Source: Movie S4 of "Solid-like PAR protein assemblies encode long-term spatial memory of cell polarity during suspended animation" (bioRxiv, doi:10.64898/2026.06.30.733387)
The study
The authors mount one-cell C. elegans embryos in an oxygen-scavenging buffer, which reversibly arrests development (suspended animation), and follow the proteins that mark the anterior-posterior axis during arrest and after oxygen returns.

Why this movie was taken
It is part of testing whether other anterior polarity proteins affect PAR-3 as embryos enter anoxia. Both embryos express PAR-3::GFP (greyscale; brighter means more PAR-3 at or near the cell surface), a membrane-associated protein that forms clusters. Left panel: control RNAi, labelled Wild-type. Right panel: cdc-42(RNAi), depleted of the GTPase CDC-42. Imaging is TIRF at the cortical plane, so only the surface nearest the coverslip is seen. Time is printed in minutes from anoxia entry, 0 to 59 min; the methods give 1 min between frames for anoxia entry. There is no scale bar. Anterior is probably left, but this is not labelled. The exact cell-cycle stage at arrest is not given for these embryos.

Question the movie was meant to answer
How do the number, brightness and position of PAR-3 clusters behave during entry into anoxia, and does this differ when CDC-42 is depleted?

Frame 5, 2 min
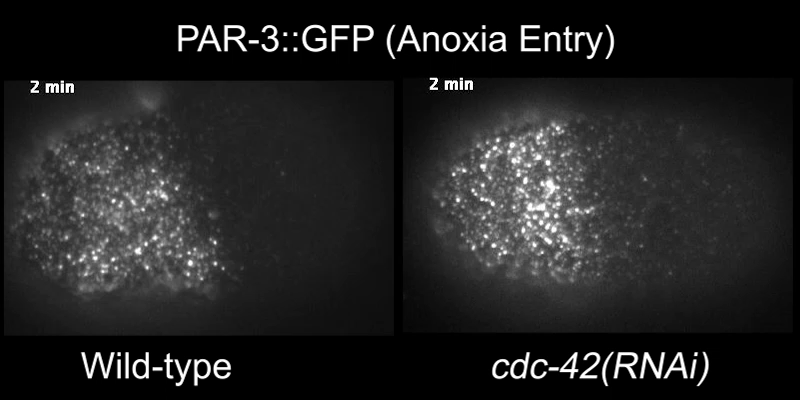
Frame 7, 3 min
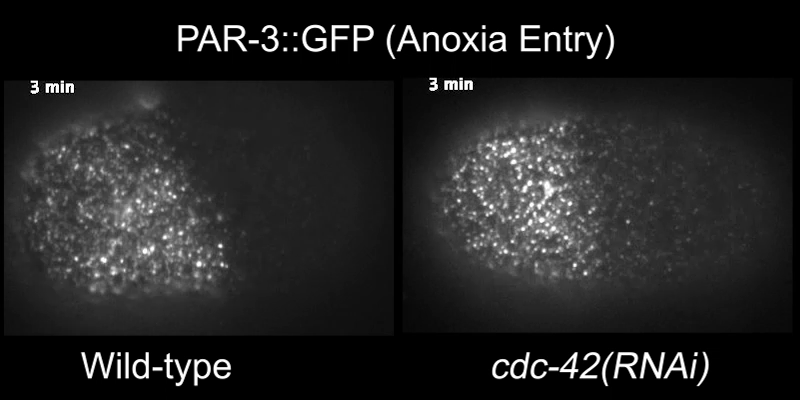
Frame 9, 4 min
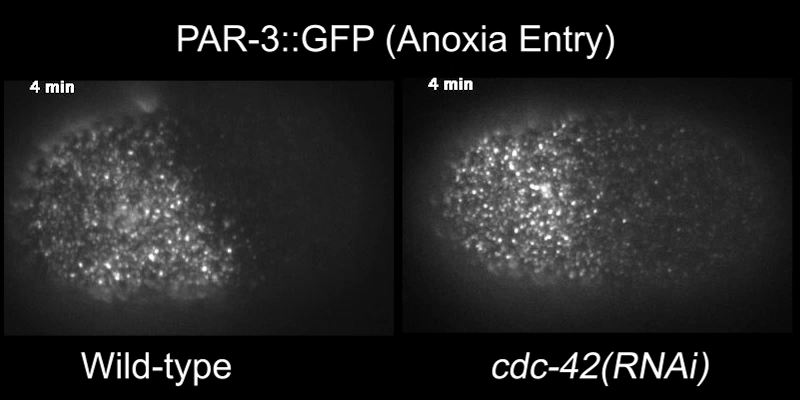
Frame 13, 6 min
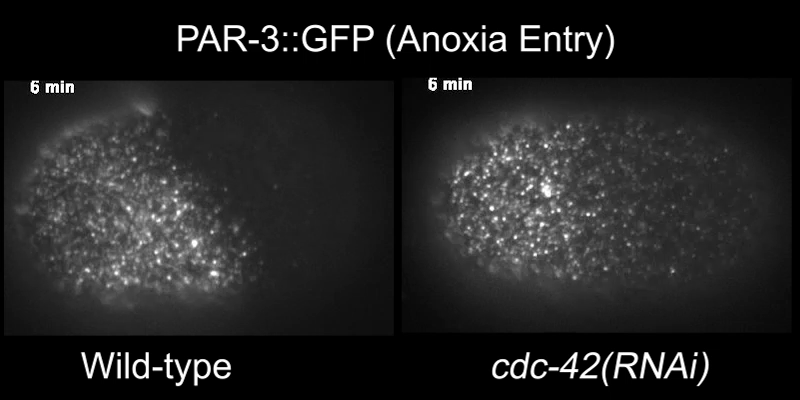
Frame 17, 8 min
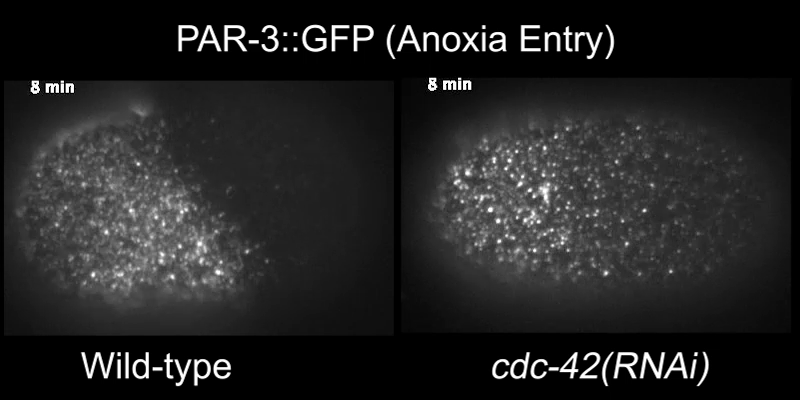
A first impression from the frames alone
Without CDC-42, PAR-3 clusters appear across the posterior while the anterior sheet stays in place. Seen: faint posterior puncta multiply from about 2 min, become discrete by 6 min, approach the pole by 8-10 min and brighten until about 20 min. Bright anterior clusters barely move over the same period, and the control posterior stays almost empty. Inference: PAR-3 is probably loading and clustering locally, not being transported from the anterior. CDC-42 may be needed to keep the posterior refractory as oxygen falls, perhaps indirectly through PKC-3 activity or the cortical flow it supports. An ordinary maintenance defect in CDC-42-depleted embryos could look the same.

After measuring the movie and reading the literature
PAR-3 clusters fill posterior without CDC-42
In one filmed worm embryo lacking the protein CDC-42, clusters of the front-end marker PAR-3 formed over the rear of the cell within about 10 to 20 minutes of losing oxygen while the front dimmed, a result that the source paper already reports and plots across many embryos.

What could not be tested comes first. The movies contain one cdc-42(RNAi) embryo, of unstated arrest stage, and none in normal oxygen; the source of the posterior PAR-3 cannot be traced; and a mass-balance test did not close.

C. elegans zygotes normally keep PAR-3 clusters on the anterior cortex. The first reader saw clusters appear over the posterior of a CDC-42-depleted embryo entering anoxia, while the anterior stayed put.

The posterior half is correct, in 1 of 1 such embryo. At one fixed contrast, clusters in a posterior box rose from 4 at 0 min to 48 at 6 min and 112 at 20 min. Posterior cluster density reached 0.82 of anterior density; in 3 of 3 wild-type embryos, measured the same way in Movies S2, S3 and S4, it never exceeded 0.15. Settling onto the coverslip explains much of the first two minutes' rise in overall brightness, but not the later multiplication of spots.

The anterior half needs correction. The boundary hardly moves, but the patch loses about 40% of its background-subtracted intensity in 20 min and breaks into discrete clusters. Early anterior dimming is not itself a CDC-42 effect, since wild-type S2 also dims and recovers. After 2 min the posterior gains only a third of what the anterior loses, so front-to-back transfer is not demonstrated.

Does PAR-3 travel along the cortex or load from the cytoplasm? After 3 min there is no coherent motion from the anterior, and the diffusion rates in Fig. 3B would carry clusters only about 2 um in 10 min. That favours local loading. But one-minute sampling cannot follow mobile clusters before about 8 min and the boundary fills first, so some local spread is likely. The cytoplasmic route remains inferred.

The paper reports all this. Fig. 4F points to posterior clusters in cdc-42(RNAi) and cites this movie; 4G-H plot their number and asymmetry against controls; S4 gives individual asymmetry traces; 4I proposes that dissolving clusters free PAR-3 to nucleate posteriorly. The effect depends on late arrest and is shared by PAR-6 and PKC-3 depletion. The authors favour a physical role over PKC-3 activity, so that part of the reader's inference is not supported.

One comparison is left as a lead only. PMC11383301 reports that in normoxia CDC-42 depletion leaves PAR-3 asymmetric when PAR-1 is present, but causes anterior loss and posterior gain in par-1 mutants. Anoxia might mimic PAR-1 loss, though PAR-1 asymmetry decays over about an hour and early-arrest embryos keep their asymmetry. The finding is real and already in print.

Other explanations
1. Transport of anterior clusters or lateral spread (about 15% as main cause; a local contribution at the boundary is likely). For: 16 px early shift; the boundary fills first; posterior-directed flow is described after PAR-6 depletion in normoxia. Against: the control shifts further yet its posterior stays empty; boundary stays put; clusters reach the pole; measured diffusion is too slow. Flow before 3 min is not excluded.
2. Posterior pressed onto the coverslip (about 4% as sole cause). It does explain much of the first-2-min rise in summed intensity. Against: background stops rising by about 6 min while spots multiply.
3. Ordinary maintenance-phase defect, not anoxia-specific (a question of context, not an exclusive rival; about 40%). For: the source says PAR-3 asymmetry is ultimately lost in normoxia after these depletions. Against: Lang et al. find cdc-42(RNAi) par-1/+ embryos keep asymmetry in normoxia and lose it only without PAR-1. Not testable here: no normoxic cdc-42 movie.
4. Bleaching or display scaling (under 3% for the posterior rise). Bleaching could contribute to anterior dimming but cannot raise the posterior; display level is stable and the control's anterior total did not fall.
5. Single-embryo peculiarity (about 3%): the movies have n=1, but the paper's replicate traces agree.

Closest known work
Nearest: source preprint 10.64898/2026.06.30.733387 (opened): same movie, same result, same explanation. Nothing in the main finding is left as new.
PMC11383301 (opened, passages read): normoxic zygotes. Same: in par-1 mutants, cdc-42(RNAi) (n = 6) raises posterior and lowers anterior PAR-3, attributed to free monomer recruitment. Different: normoxia; with one functional par-1 copy, cdc-42(RNAi) embryos (n = 7) keep asymmetry; PAR-6 depletion also gives posterior flow.
PMC5563072 (opened, passages read): CDC-42 depletion increases PAR-6 clustering and shifts the PKC-3 boundary anteriorly in normoxia; no anoxia and no posterior filling in those passages.
PMC3335856 (opened; no CDC-42 match). PMC1343549 (search result only): anoxic cell-cycle arrest. Aceto et al. 2006 known only as cited by the source.

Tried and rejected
Posterior block correlation before about 8 min: 0.13-0.3 with random vectors at many sites, neither shows nor excludes early flow. Spot linking: 0.41 v 0.28 by chance at 8 min, 0.75 v 0.31 at 16 min, but 0.31 v 0.33 at 6 min, so in-situ birth is not proven. Outline detection unstable at the left edge (11-69 px), so the early shift cannot be split into drift and cortical flow. A front moving x 197 to 338 depends on threshold and is not claimed as a wave. Mass balance: failed to close (posterior gain one third of anterior loss after 2 min; TIRF sees one surface), so I withdraw any claim of quantitative transfer. Anterior early dimming as a CDC-42-specific sign: rejected, seen in wild-type S2.

